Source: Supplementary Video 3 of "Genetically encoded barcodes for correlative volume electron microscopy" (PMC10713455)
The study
The authors build EMcapsulins, genetically encoded hollow protein nanospheres that carry metal-binding domains so they can be seen by electron microscopy. Some versions also carry a fluorescent protein and a surface binder (intrabody) against a chosen tag, and are tested in cultured cells, oocytes, fly neurons and mouse brain.

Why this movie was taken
It tests fluorescent EMcapsulins in live imaging. A fully grown mouse oocyte (around 75 µm across), held in prophase arrest, was microinjected with mRNAs for eUnaG-1M-Qt carrying an anti-mCherry intrabody (224 ng/µl, the higher of two doses) and for mCherry-RAB11A, a marker of recycling endosomes, then left about 3 h to express them. Airyscan time-lapse. Left panel: EMcapsulin (green); middle: mCherry-RAB11A (magenta); right: merge. The printed clock runs from 0.0 to 10.0 min over 44 frames; no scale bar. Companion movies show the lower dose and no EMcapsulin.

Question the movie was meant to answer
Where is the EMcapsulin signal in the living oocyte relative to mCherry-RAB11A, and how do the labelled compartments behave over time?

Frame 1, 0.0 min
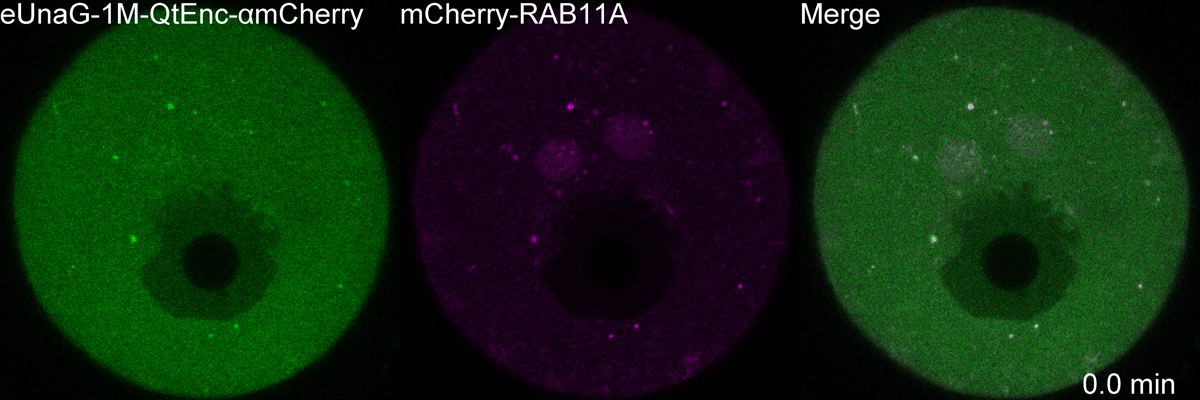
This is a mouse oocyte arrested in prophase, its large nucleus (the germinal vesicle, about 25 µm across) intact around a prominent dark nucleolus, which excludes both labels. RAB11A is a GTPase on recycling endosomes, which return membrane and cargo to the cell surface. In other work on mouse oocytes, RAB11A vesicles often form nodes of the cytoplasmic actin network and travel far along it, driven by myosin Vb [PMC5187413]. Here the anti-mCherry binder should dock EMcapsulins onto the cytosolic face of these vesicles. The test is whether the particles find them, and whether decorated vesicles still move.

At the start, most EMcapsulin is spread through the cytoplasm, probably because this dose exceeds the vesicle-bound mCherry sites, or because some binds the diffuse mCherry-RAB11A pool. The nucleus holds about two-thirds as much, as expected if assembled shells (about 42 nm for this encapsulin [PMC6668986]) pass nuclear pores poorly; the near-dark nucleolus argues against out-of-focus haze, so unassembled subunits may account for the rest. Scattered puncta carry both EMcapsulin and mCherry-RAB11A, consistent with docking, though the ratio varies. Two rounded, grainy RAB11A-rich zones, roughly 9 µm across, lie near the nucleus, with EMcapsulin only 5–10% above the surrounding cytoplasm. They are probably vesicle clusters, perhaps endolysosomal assemblies, although in earlier work those rarely exceed 5 µm at this stage [PMC11913445]. One frame cannot show whether anything is moving.

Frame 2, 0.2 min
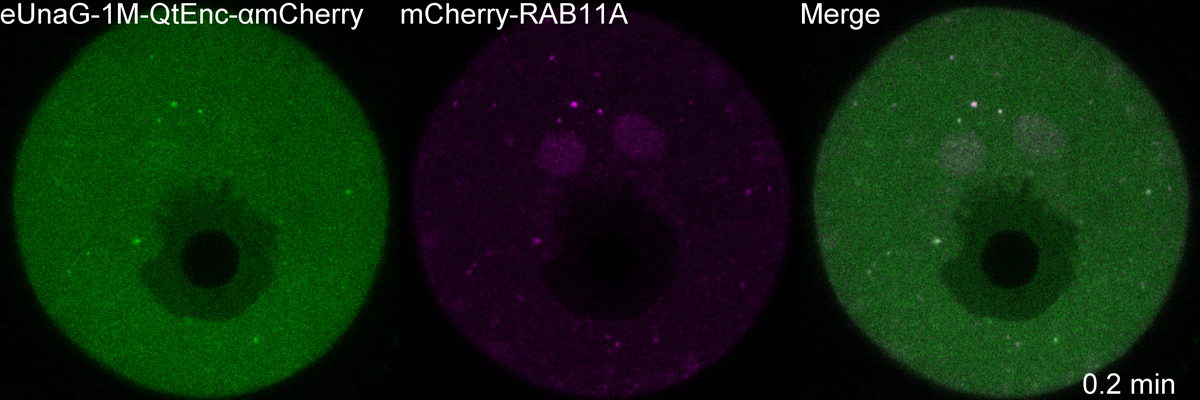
The vesicles are mobile, and decorated ones keep both labels as they shift. The brightest double-labelled punctum, beyond the RAB11A-rich zones, and another beside the nucleus each appear to move a little under 1 µm in about 14 s, with EMcapsulin and mCherry-RAB11A displaced together. That supports docking on the same structure rather than chance overlap. Many smaller puncta cannot be matched between frames, and new double-labelled ones appear elsewhere, probably because vesicles travel far or leave the optical section. Actin-based transport by myosin Vb or general cytoplasmic stirring could each explain this.

The two RAB11A-rich zones each shift by roughly 1–1.5 µm, in different directions, while the nucleolus moves about half as far, so they are not simply carried along with the nucleus. They stay intact, still holding only slightly more EMcapsulin than the cytoplasm around them. The nuclear margin facing them remains jagged and its finger-like folds change shape; in other mouse oocyte work, cytoskeletal forces stir the cytoplasm and agitate the nuclear envelope this way [PMC9424315].

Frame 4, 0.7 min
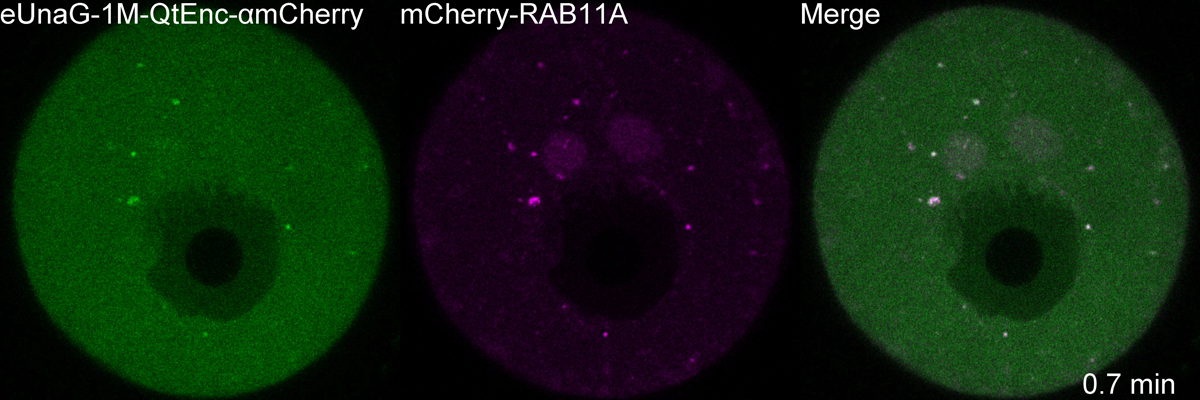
Recycling endosomes now gather next to the nucleus. A double-labelled pair appears between the nearer RAB11A-rich zone and the nuclear margin, and about 14 s later an irregular, roughly 2 µm cluster sits about 1 µm away. The pair probably tightened or gained neighbours. Tethering by RAB11A effectors or convergence along actin could do this, but so could EMcapsulins bridging vesicles, since each particle should display many mCherry binders. Fusion cannot be told from clustering here. A separate compact double-labelled punctum further along the nuclear flank is bright at 0.5 min and gone at 0.7 min.

Mobility differs between vesicles. The punctum beyond the zones stays within about 1 µm throughout, both labels shifting together, while others nearby and across the nucleus appear or vanish between frames. This suggests local tethering for some and travel or focal-plane crossing for others. EMcapsulin loading varies too: one bright RAB11A punctum carries relatively little.

The nearer zone settles while the farther one still jiggles by about 1 µm. Both keep only slightly more EMcapsulin than the cytoplasm, perhaps because the particles penetrate them poorly. The nuclear folds appear shallower.

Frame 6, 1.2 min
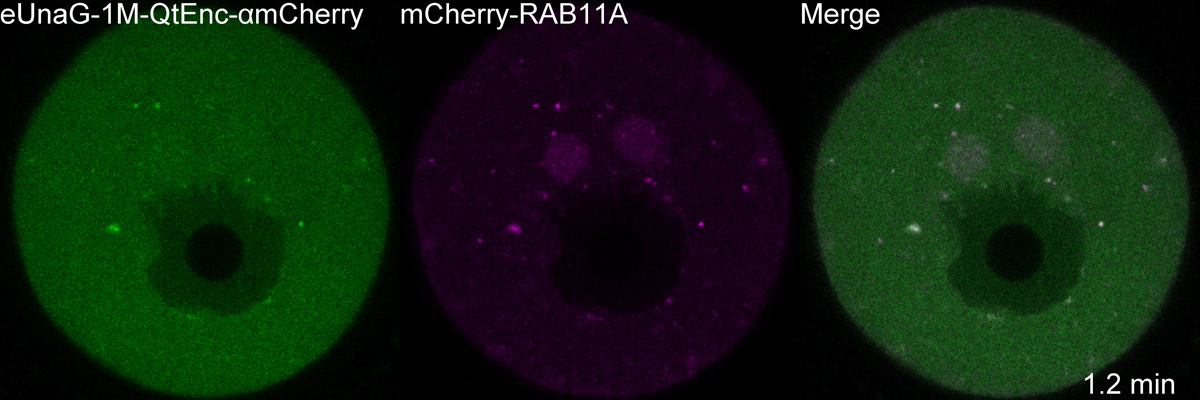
Recycling endosomes move several micrometres while still carrying EMcapsulins, though identities are uncertain. The cluster seen beside the nearer zone is replaced at 0.9 min by an elongated, double-labelled body on the nuclear flank, which shifts nearly 3 µm further out in the next 14 s, at least 0.2 µm/s. If this body is the earlier cluster, it travelled more than 5 µm in 14 s. It could equally be the compact punctum that sat within 3 µm of this place at 0.5 min and has returned to the optical section. The RAB11A-rich zones shift only about 1 µm, so bulk flow explains the outward move poorly; transport along actin by myosin Vb is probable, though not tested here. Any EMcapsulin bridging has not stopped the body moving.

Motion is intermittent: a punctum across the nucleus shifts outward by roughly 3 µm, then nearly stops, probably alternating between transport and tethering. The punctum beyond the zones, which I suggested was tethered, now appears to move about 3 µm and then 2 µm, so any tether was brief. The zones' EMcapsulin remains only slightly above the cytoplasm.

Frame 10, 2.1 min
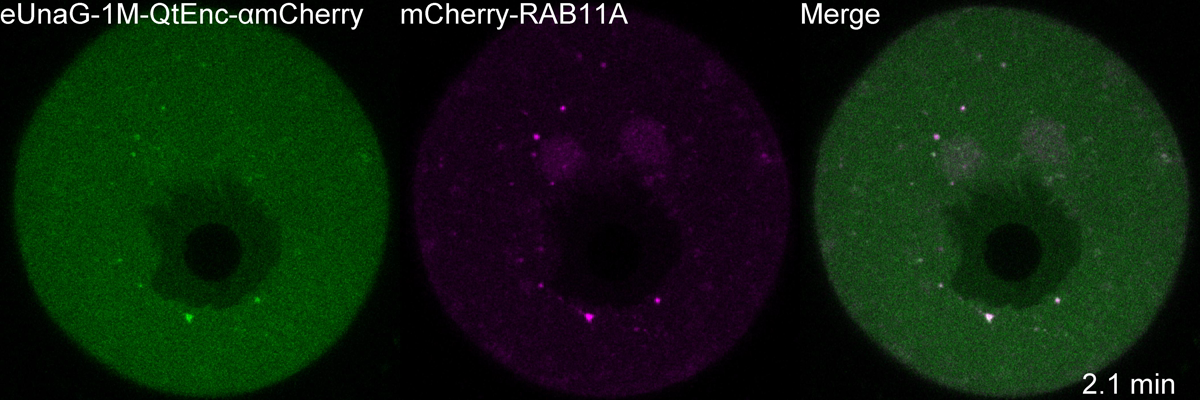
Recycling endosomes keep entering and leaving the optical section around the nucleus, and the brightest arrivals carry EMcapsulin. The elongated body is gone within 14 s, having either dispersed or left the plane. A bright double-labelled structure is visible at 1.9 min on the nuclear side away from the RAB11A-rich zones, then moves about 1.5 µm with both labels. I cannot link it to the lost body.

RAB11A signal briefly forms a line several micrometres long along the nucleus at 1.6 min, and a faint strand now trails from the new structure. These could be tubular endosomes, vesicles in single file along actin, or motion blur. A fainter punctum stays within about 3 µm at the nuclear margin, suggesting local retention.

EMcapsulin loading remains uneven: two bright RAB11A puncta near the closer zone carry relatively little. The diffuse EMcapsulin signal has dropped by nearly a fifth since the start while RAB11A holds steady; UnaG bleaches readily [PMC6959352], so this need not mean docking or loss of particles. The zones persist with EMcapsulin only slightly above their surroundings, while the nuclear folds look sharper again, so their shallowing was reversible.

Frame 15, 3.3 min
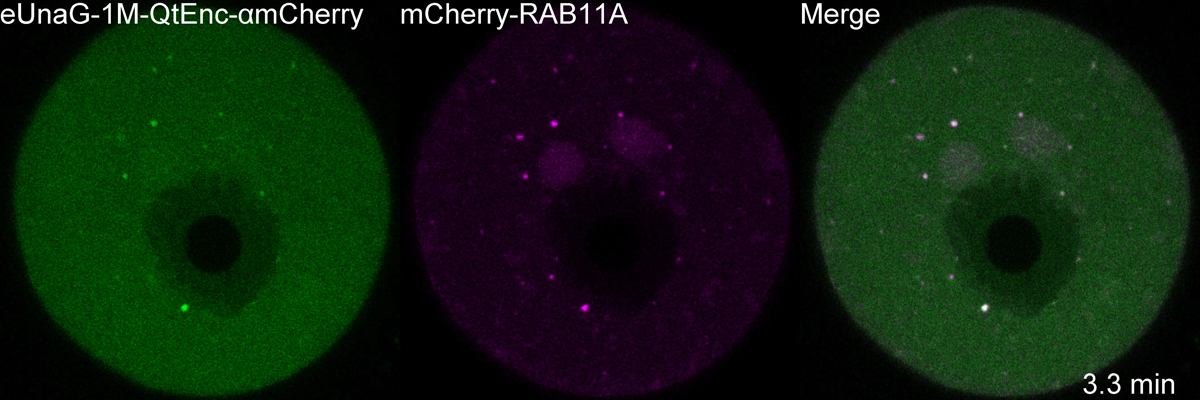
Recycling endosomes are still crossing in and out of the optical section, but the brightest one behaves as if held near one side of the nucleus. Its trailing strand is gone by 2.3 min, leaving a compact double-labelled body. At 2.6 min only a dim, double-labelled blur remains there; by 2.8 min a bright body is back about 4 µm from its 2.3 min position, then shifts only about 2 µm per step. Dipping out of the plane and returning is the simplest reading.

Several puncta now lie outside the closer RAB11A-rich zone. One double-labelled pair there appears to close from about 2.3 to 1.5 µm, and a single elongated spot occupies that region at 3.3 min. This could be tethering, possibly with EMcapsulin bridging, or fusion. However, the final spot carries little EMcapsulin, so it may be a different vesicle. A RAB11A punctum beside the brightest body is also EMcapsulin-poor, so uneven loading may occur even between neighbours. Both zones persist with EMcapsulin only slightly above the surrounding cytoplasm.

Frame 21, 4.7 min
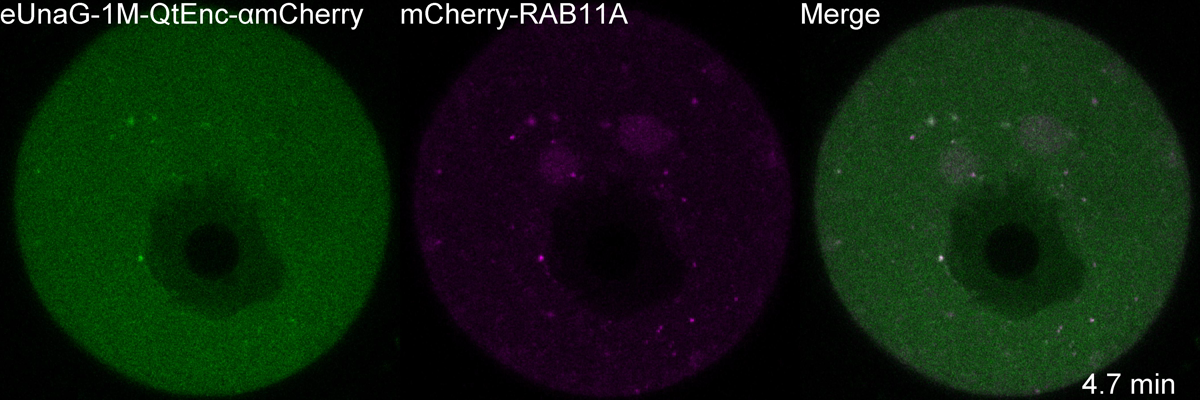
The recycling endosomes linger in one neighbourhood for tens of seconds, then leave. The brightest body near the nucleus shifts about 2 µm by 3.5 min, then perhaps 3–4 µm, and only a faint spot remains in that region at 4.0 min, so it was held there for about 1.5 min. At 3.7 min its RAB11A stays bright while EMcapsulin looks much weaker. Rapid shedding seems unlikely; a different vesicle, or channels catching a moving one at slightly different moments, is more probable, so uneven ratios are weaker evidence for uneven loading than I suggested.

Outside the nearer RAB11A-rich zone another bright double-labelled body appears at 3.7 min, blurs at 4.0 min and is bright again at 4.2 min within about 2 µm, as expected of one vesicle dipping through the focal plane. From 4.0 to 4.4 min a third punctum stays within about 2.5 µm at the edge of the farther zone, then fades. EMcapsulin-decorated vesicles can therefore approach a zone whose interior holds only slightly more EMcapsulin than the cytoplasm, though docking there is unproven.

The nucleus gradually becomes more angular, bulging on the side away from the zones, while the nucleolus shifts only about 1 µm. Cytoskeletal forces probably deform the envelope.

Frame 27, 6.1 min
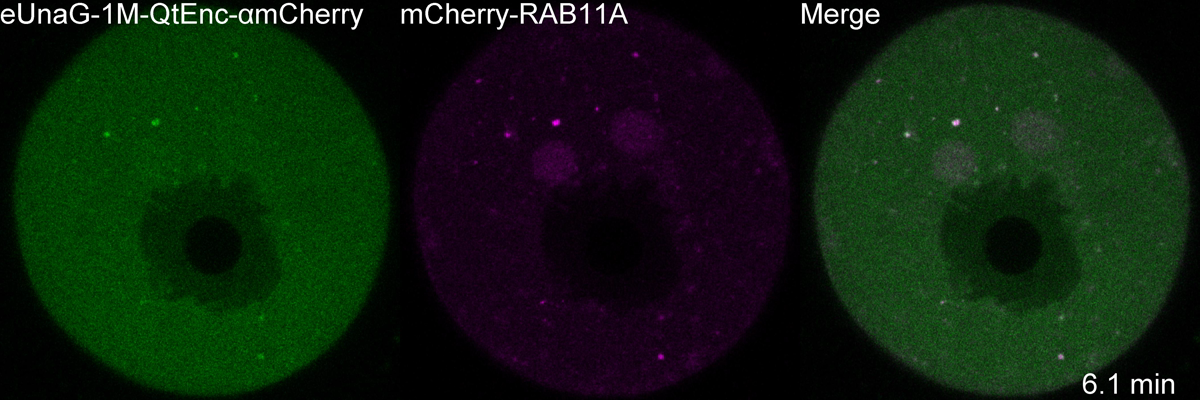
A recycling endosome appears to be held outside the nearer RAB11A-rich zone. A bright double-labelled body at 4.9 min becomes faint and diffuse, but signal for both labels stays visible in every frame within about 3 µm until a bright body returns at 5.8 min; it then shifts 2–3 µm by 6.1 min. One body bobbing through the focal plane is probable, perhaps loosely held by actin or tethers, but successive vesicles passing one site would look similar. Elsewhere turnover is quick: the bright punctum beside the nucleus is gone by 4.9 min.

The nuclear bulge on the side away from the zones relaxes by more than 2 µm at 5.4 min and re-forms by 6.1 min, while the folds facing the zones sharpen and spikes appear elsewhere on the margin. The angular shape is therefore a repeated fluctuation rather than a lasting change, as expected of a pliable envelope pushed by the cytoskeleton. The nucleus remains intact, consistent with continuing prophase arrest, and both zones persist with EMcapsulin only slightly above the surrounding cytoplasm.

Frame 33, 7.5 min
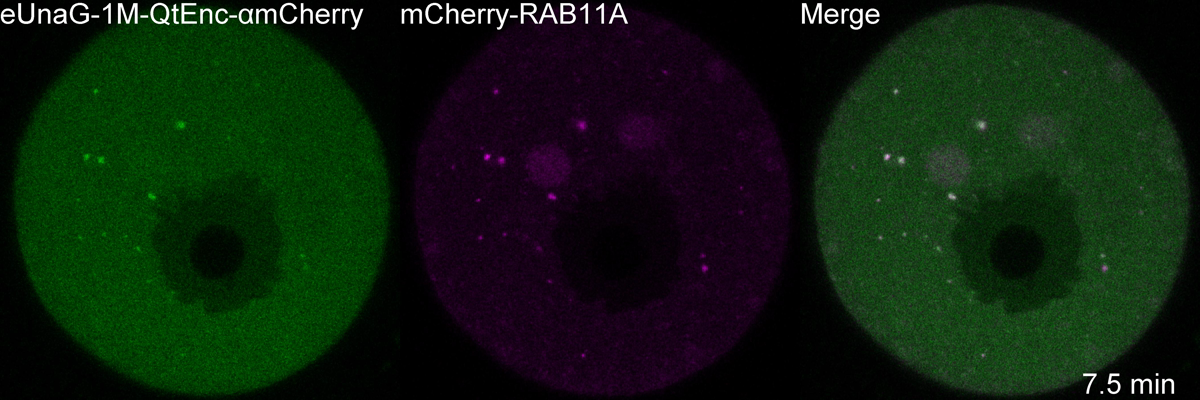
Recycling endosomes pause around the nucleus, and several paused ones carry EMcapsulin. A RAB11A punctum between the nearer zone and the nucleus stays within about 1 µm from 6.8 to 7.5 min, while its EMcapsulin goes from weak to clear. Gradual docking, focal drift or replacement by a better-decorated vesicle could explain this. Across the nucleus, a bright double-labelled body holds within about 1 µm between 7.0 and 7.2 min, then a dimmer signal remains there. Such pauses fit local tethering or actin trapping, though successive vesicles stopping at one site remain possible.

Outside the nearer zone, two double-labelled puncta appear to approach from roughly 6 to 3 µm between 7.0 and 7.5 min without merging, so convergence need not produce immediate fusion or bridging.

The nuclear folds deepen beside the paused punctum, suggesting cytoskeletal pushing there, but not that the vesicle causes it. Both zones still hold only slightly more EMcapsulin than the cytoplasm; the farther one shrinks and fades, probably by drifting partly out of the section.

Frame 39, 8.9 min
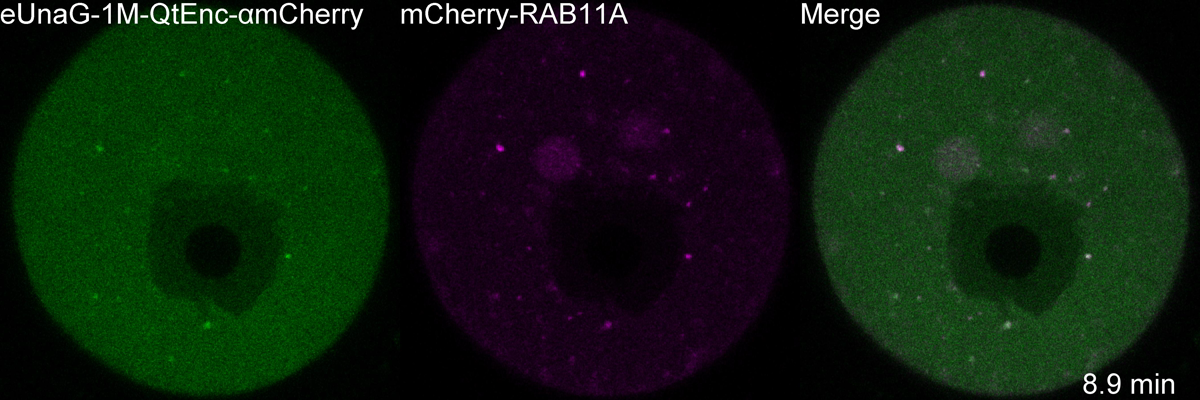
Recycling endosomes outside the nearer RAB11A-rich zone may now be joining. The double-labelled pair I described as approaching without merging closes further, to about 2 µm by 7.7 min, and stays that close at 7.9 min. It is replaced by a diffuse patch, then by one slightly elongated, double-labelled body from 8.4 min, moving only about 1 µm per step. Tethering, EMcapsulin bridging or fusion could produce this, but loss of one partner from the optical section cannot be excluded.

Other vesicles also linger. On the nuclear side away from the zones, RAB11A signal stays within about 2 µm from 7.9 to 8.9 min, with EMcapsulin clearest from 8.4 min, again suggesting local retention or repeated visits. The punctum between nearer zone and nucleus dims by 7.7 min, and puncta come and go there afterwards.

The nuclear folds facing the zones smooth out while a notch forms near the lingering vesicle, probably as cytoskeletal pushing shifts around the envelope. Both zones remain with EMcapsulin only slightly above the surrounding cytoplasm.

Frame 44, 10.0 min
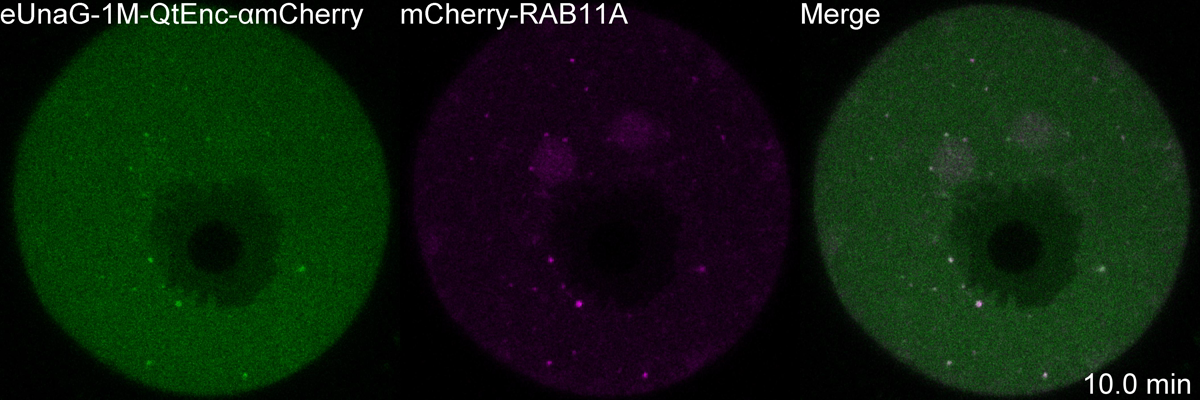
The recycling endosomes again show local retention. From 9.3 to 10.0 min, two bright double-labelled bodies remain near the nucleus. One stays within about 3 µm at its flank; the other, on the side away from the zones where signal had already been lingering, shifts 1–2 µm per step, then nearly 4 µm. Alternating tethering and actin-based transport would fit, though neither is tested here.

The joined body outside the nearer RAB11A-rich zone fades by 9.1 min to faint RAB11A signal without visible EMcapsulin, probably as it leaves the section, and is gone by 9.6 min. At 9.8 min two double-labelled puncta about 2 µm apart sit almost where it had been, then are lost. If they are the same vesicles, their earlier joining was reversible tethering rather than fusion; new arrivals are equally possible.

Small double-labelled puncta edge the nearer zone at 10.0 min, while both zones' interiors hold only slightly more EMcapsulin than the cytoplasm. Nuclear folds now bristle on the side away from the zones, so envelope agitation has shifted again without breakdown. Throughout, EMcapsulin marks many mobile RAB11A vesicles without visibly immobilising them, but proving normal transport needs the EMcapsulin-free comparison.

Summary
RAB11A recycling endosomes carry membrane and cargo through this arrested oocyte, and anti-mCherry EMcapsulins probably dock on their cytosolic face. From 0.0 min, most bright RAB11A puncta also carry EMcapsulin, while much EMcapsulin stays diffuse in the cytoplasm and less enters the nucleus. Decorated vesicles move with both labels, for example nearly 3 µm in 14 s beside the nucleus by 1.2 min. Others stay in one neighbourhood for 1–2 min (1.9–3.5 min beside the nucleus; 4.9–6.1 min outside the nearer RAB11A-rich zone), and many enter or leave the optical section. Known myosin Vb transport on actin [PMC5187413] could explain the moves and tethering the pauses, but neither is tested. A pair outside the nearer zone converges from about 6 to 2 µm between 7.0 and 7.7 min and looks like one body from 8.4 min, without proof of fusion. Both RAB11A-rich zones persist to 10.0 min, each stepping about 0.6 µm per frame yet ending within about 1.5 µm of its start. The nuclear envelope folds and relaxes repeatedly but stays intact, consistent with continuing prophase arrest.

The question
Location is clear for bright puncta: about nine in ten carry EMcapsulin signal, against 2% of positions displaced by a few micrometres, and under 1% of puncta show such signal in the EMcapsulin-free companion oocyte. Both labels also shift together at 0.0–0.2 min, favouring docking over chance overlap. The EMcapsulin-to-RAB11A ratio varies about threefold between puncta, partly because moving vesicles may be caught at slightly different moments in each channel. The two large RAB11A-rich zones are only weakly enriched. Behaviour is less certain, because one section every 14 s leaves identities, speeds and fusion open. Still, a bright RAB11A punctum has another within 2 µm in the next frame in 32% of cases here, 45% at the lower dose and 52% without EMcapsulin (about 6, 12 and 19% by chance). Decorated vesicles therefore look no less mobile than undecorated ones, though this is one oocyte per condition with different numbers of puncta.

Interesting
First, EMcapsulin in the RAB11A-rich zones is consistently but only 5–10% above the surrounding cytoplasm, roughly half as much per unit of RAB11A as on bright puncta. Similarly bright RAB11A patches without EMcapsulin give far less signal in that channel, so bleed-through cannot explain it. Particles may penetrate a dense vesicle matrix poorly, some mCherry may be enclosed where the binder cannot reach it, or the zones may simply contain more cytosol; the cause is unknown. Stain for endolysosomal markers, compare a small anti-mCherry nanobody with EMcapsulin, and examine the zones by electron microscopy.

Second, nuclear folds deepen and relax, with the most affected side changing (for example 3.3, 7.5 and 10.0 min), and one bulge relaxes at 5.4 min and re-forms by 6.1 min. Cytoskeletal forces probably agitate the envelope, as reported in mouse oocytes [PMC9424315]; the shape changes are clear. Image actin and microtubules while inhibiting each.

Third, vesicles linger or reappear locally. For about 2 min, puncta recur within 1.5 µm of one another roughly twice as often as chance, but by 2.5–4 min this is close to chance. That suggests transient tethers or actin nodes, or vesicles bobbing through the focal plane, rather than fixed sites. Fast volumetric tracking with labelled actin, with and without EMcapsulin, would test this.

